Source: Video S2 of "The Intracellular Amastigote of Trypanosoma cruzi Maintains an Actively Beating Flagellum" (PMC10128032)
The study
The authors image the intracellular amastigote stage of T. cruzi, which lives in the cytoplasm of mammalian host cells and keeps a short flagellum extending beyond the opening of its flagellar pocket. They examine this flagellum by live imaging in host cells and in isolated parasites.

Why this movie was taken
Most of the live imaging used parasites expressing a GFP-tagged flagellar protein (SMP1-1-GFP). This movie instead shows the untagged parental Tulahuén strain, as a comparison without the transgene. Amastigotes are inside a live normal human neonatal dermal fibroblast; no drug treatment is mentioned. Single bright-field panel, greyscale, no fluorescent marker. White arrowheads, present in the first frame and absent from the last, indicate visible amastigote flagella. The printed clock runs from 0.0 to 27.6 s over 257 frames (about 0.11 s per frame if evenly spaced). Scale bar 2 µm. Time after infection is not stated for this movie.

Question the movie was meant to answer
How do the flagella of untagged amastigotes behave over time inside a host cell, and is this the same as or different from parasites expressing the GFP tag?

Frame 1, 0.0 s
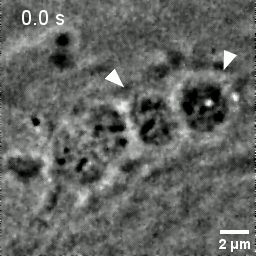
A dermal fibroblast is carrying *Trypanosoma cruzi* amastigotes, the replicating stage that lives free in host cytosol. A row of about four rounded parasites, roughly 3 µm across, sits in the granular host cytoplasm; the two at the lower-left end overlap, so their borders are uncertain. Contrast is purely optical. The dense granules inside the bodies are probably acidocalcisomes or lipid stores, and some of the short bars could be kinetoplasts, the mitochondrial DNA beside the flagellar base, but without a marker I cannot assign them.

Each amastigote builds its flagellum from a basal body within the flagellar pocket, and only a short tip emerges. In other trypanosomatid stages, dynein slides axonemal microtubules to bend a long flagellum for swimming. The amastigote's stub has often been regarded as non-motile, with sensing or host contact proposed as its roles.

Two flagella are marked, one near the junction of the middle parasites and one at the upper side of the rightmost body; both are faint, short dark features against the cytoplasm. One still frame cannot show whether they move. Because this strain carries no SMP1-1-GFP, any movement that follows could not be blamed on the tag, provided it is distinct from drift of the cell bodies or surrounding host organelles.

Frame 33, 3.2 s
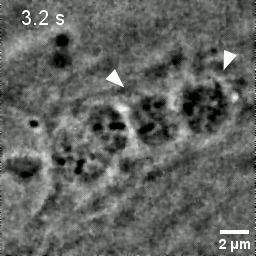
The amastigotes stay in place while structures inside them swing, most strongly in the lower-left parasite. Its dense bar is steep at 0.9 s, tips about 30° shallower by 1.2 s, is steep again at 2.0–2.1 s, drops by 2.5 s and recovers by 3.1 s. Its neighbour's bar tilts up more slowly, to about 40° by 2.3–2.6 s, and is level again by 3.0 s. In the parasite second from the right, the bar tips shallower within 0.2 s and then rocks only slightly. The paired host granules move less than 0.15 µm, which rules out drift of the whole field. If the bars are kinetoplasts, which are physically tethered to the flagellar basal body, the swings could reflect force from the flagellum; jostling by host cytoplasm is the alternative.

The marked flagellum of the rightmost parasite changes position. It points outward from the upper edge, toward its arrowhead, at 0.2–0.6 s, stands upright at 1.7–1.9 s, lies close against the body until about 3.1 s, and shows a short tip bent over the body at 3.2 s. A swing from outward to inward fits slow bending of the flagellum better than drift, although body rotation could add to it. The streak on the parasite second from the right is lost after the first frame.

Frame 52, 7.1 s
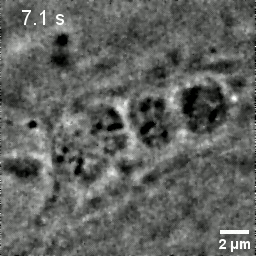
The flagellum of the parasite second from the right swings out and back, and the dense bar inside the same cell moves with it. The flagellum runs straight toward its marker at 3.3 s, stands upright and then curves beside the body at 3.6–4.2 s, and leans outward again by 4.5 s. The bar steepens by about 20° while the flagellum lies alongside the body and tips back at 4.4 s as it swings out. This is the movement expected if the flagellum bends and twists its own basal body and kinetoplast, though turning of the whole cell could move both together.

The other cells do not share this timing. The lower-left bar, after its earlier swings, holds steep from about 3.3 to 5.0 s, and its neighbour's bar tilts up briefly near 4.8 s. The paired host granules stay put, so the force seems local to each parasite.

The rightmost parasite loses its short inward tip soon after 3.2 s, and a compact dense body appears on its opposite side by 3.6 s. At 7.1 s that body is elongated and a short stub again lies against the upper edge. The recording skips from 5.0 to 7.1 s, so what happened between is unknown.

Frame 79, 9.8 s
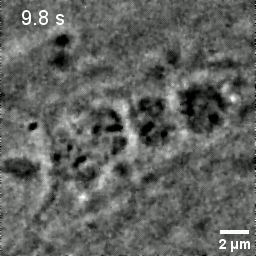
Rocking now shows most clearly in the lower-left amastigote. Its dense bar stands steep at 7.1–7.8 s, drops by about 35° within 0.3 s to lie shallow at 8.0 s, partly recovers, is steep again at 8.7–9.5 s and tips back by 9.8 s. This repeated reversal, with the cell holding its place and the paired host granules hardly moving, argues against steady drift or a single turn.

If the bar is the kinetoplast, the basal body it is tethered to could be twisting as the flagellum bends. Small granules beside it also shift, so partial rocking of the whole body is equally possible. No flagellum can be traced on this parasite, so here a beat is only inferred.

The parasite second from the right also moves: its bar tips through about 25°, shallow near 7.5 and 8.7 s and steeper near 8.1 and 9.8 s. At 9.1–9.6 s its flagellum shows as a thin curved line along the body edge. The rightmost parasite keeps a short stub at its upper edge until about 8.0 s and then loses it, and its elongated dense body becomes compact, consistent with the flagellum swinging outward while its base or the whole cell turns.

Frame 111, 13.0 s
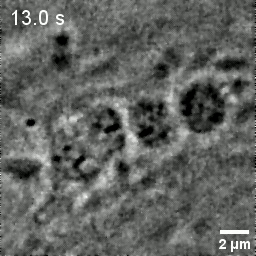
The rightmost amastigote now shows its flagellum beating. A thin dark process rises from the upper outer edge at 10.0 s, stands more than 1 µm clear of the body by 10.3 s and fades over the next few tenths of a second. It returns straight at 11.7–11.8 s, its tip folds inward over the body by 12.2 s, and it then draws down against the body edge until about 12.5 s and is gone by 12.6 s. A process that extends, hooks and folds back in order is bending, which body rotation or focus alone would not readily produce. Dynein-driven sliding is the probable motor: amastigotes retain a 9+2 axoneme with dynein arms [PMC10470501].

The lower-left parasite's bar swings about once a second, steep at 10.2–10.4, 11.1 and 12.1 s and shallow at 10.7–10.9, 11.3–11.8 and 12.7–12.9 s. Its overlapping neighbour's bar also tilts, up at 10.2–10.4 and 12.9 s and level at 11.9–12.3 s, with its own timing. The paired host granules hold position, although a lone granule has crept about 0.3 µm, so some host jostling remains possible. The swings recur but are unequal, so the movement is only loosely rhythmic.

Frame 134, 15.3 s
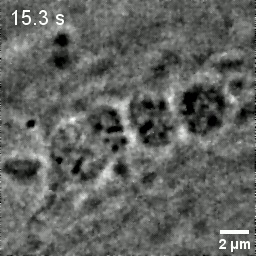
The two overlapping lower-left amastigotes keep rocking, and for two reversals their internal bars tilt in opposite senses. The lower-left bar steepens at 13.4 s as its neighbour's bar flattens. The lower-left bar is shallower at 14.2–14.3 s while the neighbour's is more inclined, and the first arrangement returns by 15.0–15.2 s. Drift, or a uniform rotation of the field, would not turn them in opposite directions, and the paired host granules stay put. Contact between the bodies may pass force from one to the other, or each may be driven by its own flagellum. Two reversals are too few to show a fixed phase.

The parasite second from the right again links its flagellum with its bar. The bar is shallow at 14.4 s and steepens by about 30° within 0.3 s, just as its flagellum appears as a thin curved line along the body edge facing its neighbour; both then persist to 15.3 s. The flagellum has probably swung in against the body and is being held there. No process can be followed on the rightmost cell, whose flagellum may point away or lie out of focus.

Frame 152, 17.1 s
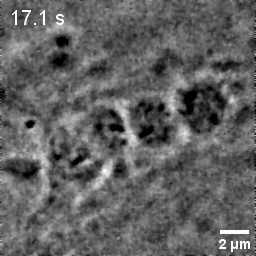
The lower-left amastigote rocks in brief swings separated by a pause. Its dense bar flattens between 15.3 and 15.6 s, is steep again by 15.9–16.2 s, holds there until 16.9 s, then flattens once more by 17.1 s. Swings completed within about 0.3 s, with a hold of nearly a second, look more like intermittent pulling than slow drift. Bursts of flagellar bending could do this through the basal body, if the bar is the kinetoplast.

The neighbour makes a smaller swing at 15.5–15.9 s, then its bar levels and by 17.1–17.2 s tips slightly past level in the same rotational sense as the lower-left bar, so the opposed tilting I noted earlier was not a stable coupling. The two cells probably move partly independently.

In the parasite second from the right, the flagellum stays curved along the body edge until 16.1 s and is lost at 16.2 s, when the bar tips shallower by about 20°. Flagellum and bar therefore release together, after roughly a second and a half in one posture. Some host organelles change contrast, so focus may contribute, but the joint change fits a flagellum swinging out and relieving the twist at its base.

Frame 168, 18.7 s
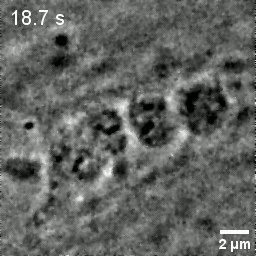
The amastigotes keep rocking in place, and the two overlapping lower-left cells now move at different paces. The lower-left parasite's dense bar stays shallow until 17.6 s, steepens by 17.9 s, flattens by 18.4 s and is steep again by 18.7 s. Its neighbour's bar instead turns mostly in one direction, through level to an opposite tilt, without following that reversal. Contact or shared flow alone would not readily give two such different patterns, so each cell is probably driven partly by its own force, plausibly its flagellum acting through the basal body.

The rightmost amastigote's flagellum shows briefly at its upper outer edge at 17.6–17.7 s and rises there again from 18.4 s, standing clear of the body by 18.5–18.7 s. The parasite second from the right shows its flagellum along the body edge at 18.3–18.7 s, and its bar, shallow at 17.7 s, steepens by about 30° by 18.4 s. That pairing of flagellum and bar repeats what this cell did earlier, so bending at the base is a likelier cause than focus, although the cell's granules regroup and some turning of the body is probable.

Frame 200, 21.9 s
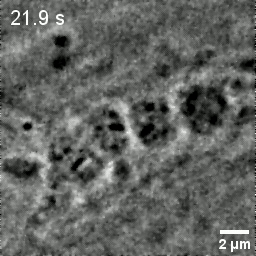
The rightmost amastigote's flagellum completes another stroke. Upright at 18.7 s, its tip bends inward over the body by 19.0 s, and the process shortens against the body edge and is lost by about 19.6 s. It bends in the same inward direction as in the earlier stroke.

The two lower-left cells briefly turn the same way. The lower-left bar flattens from 18.9 to 19.3 s and its neighbour's levels about 0.1–0.2 s later, then both steepen by 19.8 s. The bar second from the right does not join them: it stays inclined and drops only at 20.0 s. Afterwards the pair separates, with the neighbour level at 20.3 s while the lower-left bar is still inclined, and the lower-left bar shallow from 20.6 to 21.6 s. Their tilts have shown no consistent relation so far, so this match may be chance, although contact could pass some force.

In the parasite second from the right the flagellum curves along the body edge at 19.2–19.8 s, just before the bar drops, and again at 21.1–21.8 s while the bar is steep; it is gone by 21.9 s.

A host organelle beside the rightmost parasite shifts about 1 µm, probably by motor transport, so the host cytoplasm is not passive.

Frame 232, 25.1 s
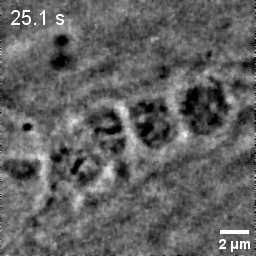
The rightmost amastigote's flagellum beats again. A straight process appears at its upper outer edge at 24.4 s, shifts inward over the next half second and by 25.0–25.1 s is bent over the body. The sequence from straight to inward hook, from the same site as before, strengthens the case for active bending, because rotation of the cell would move its granules as well and a focal shift would not change the direction of the tip.

The lower-left cell makes another brief swing and then holds. Its dense bar dips at 22.1 s, steepens by 22.4–22.6 s, tips shallower at 22.8–23.1 s, is steep again by 23.3 s, then changes little through 25.1 s. The neighbour's bar swings out of step, tilted at 22.9 s and nearly level at 23.2 s, which again favours force acting locally on each cell. Its bar sometimes joins the dark arc above it when it tilts; this arc was present from the start, so it need not mean a new turn of the cell.

The flagellum of the parasite second from the right curves along its body edge at 23.4–24.2 s and then disappears, as in its earlier swings.

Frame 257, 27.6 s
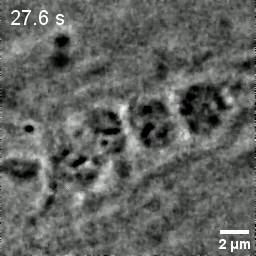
The amastigotes are still rocking in place as the recording ends. The lower-left cell's dense bar stands steep at 25.5 s, drops shallow by 25.9 s, rises a little at 26.3 s, falls back by 26.6 s, jumps to steep within 0.3 s and drops again by 27.6 s. Its fast movements go both ways, so they give no sign of a quick pull followed by a slow passive return. The neighbour's bar tilts through about 30°, just past level at 25.7 s and raised at 26.2 s, with different timing, so the drive again looks local to each cell.

The rightmost parasite's flagellum stays bent inward at the upper edge until about 26.1 s and is lost by 26.3 s, having probably swung away. The parasite second from the right again shows its flagellum near the body edge toward the end, with its bar steep.

Overall, two untagged amastigotes bend their flagella slowly and irregularly, with pauses, and internal bars rock in them and their neighbours. The movement therefore does not require SMP1-1-GFP. A sequence from straight to hooked could be followed more than once on the rightmost cell, but this movie alone cannot show whether the tag alters the rate.

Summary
*Trypanosoma cruzi* amastigotes replicate free in host cytosol, each with a short flagellum emerging from its flagellar pocket. They retain a 9+2 axoneme with dynein arms, and the flagellum averages about 2.7 µm [PMC10470501]. In *T. brucei* the basal body is physically tied to the kinetoplast [PMC9242489], so bending could also twist structures inside the cell.

Over 27.6 s, with a gap from 5.0 to 7.1 s, about four amastigotes rocked in place in a fibroblast without travelling. The rightmost parasite's flagellum extended and then hooked inward over the body at 11.7–12.5, 18.4–19.5 and 24.4–26.1 s. In the parasite second from the right, the flagellum repeatedly swung against the body edge and away, as at 3.3–4.5 and 14.6–16.1 s, and that cell's dense bar, possibly its kinetoplast, tended to steepen with it. The lower-left parasite's bar swung through about 30–40°, roughly every 1.1 s (0.7–2.2 s) from 7.1 s on, and held steep for over a second at 3.3–5.0 s. Neighbours' bars moved with unrelated timing, and the paired host granules stayed within 0.15 µm, which points to force acting locally on each cell.

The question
Untagged amastigotes move their flagella inside the host cell, slowly, irregularly and with pauses. The best direct evidence is the rightmost parasite's flagellum, straight at 11.7–11.8 s, hooked inward at 12.2 s and folded against the body by 12.5 s, with similar sequences at 18.4–19.5 and 24.4–26.1 s. Rocking of the lower-left cell is supporting but indirect, since its flagellum is not visible. Because this strain lacks SMP1-1-GFP, the tag is not needed for beating. Tagged parasites in the companion movies look alike in kind: a CL Brener flagellum bends from upright to folded within about a second, and a Tulahuén one bends too, but that movie, at about 1.1 s per frame, is too slow to compare rates. A difference in rate is therefore not excluded.

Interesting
First, in the parasite second from the right the bar's tilt followed the position of its own flagellum and not the bars of its neighbours were related to it. If the bar is the kinetoplast, flagellar force may reach mitochondrial DNA through the basal body; turning of the whole cell could also move both. The association is moderate, and the bar's identity is a guess. A live DNA dye with a basal-body marker, compared with axonemal dynein knockouts, would test this.

Second, the two overlapping lower-left cells turn together at about 18.9–19.8 s but oppositely at 13.4–15.2 s, with no relation overall. The independence is fairly secure; any coupling through contact is unproven and the matches may be chance. Comparing touching, separated and motility-deficient parasites would distinguish these.

Third, the parasites beat without net travel while a host organelle beside the rightmost one shifts about 1 µm around 19–22 s. Host crowding may restrain them, and host motors may jostle them. Both are tentative. Perturbing host actin or motors, with isolated parasites as controls, would test each contribution.

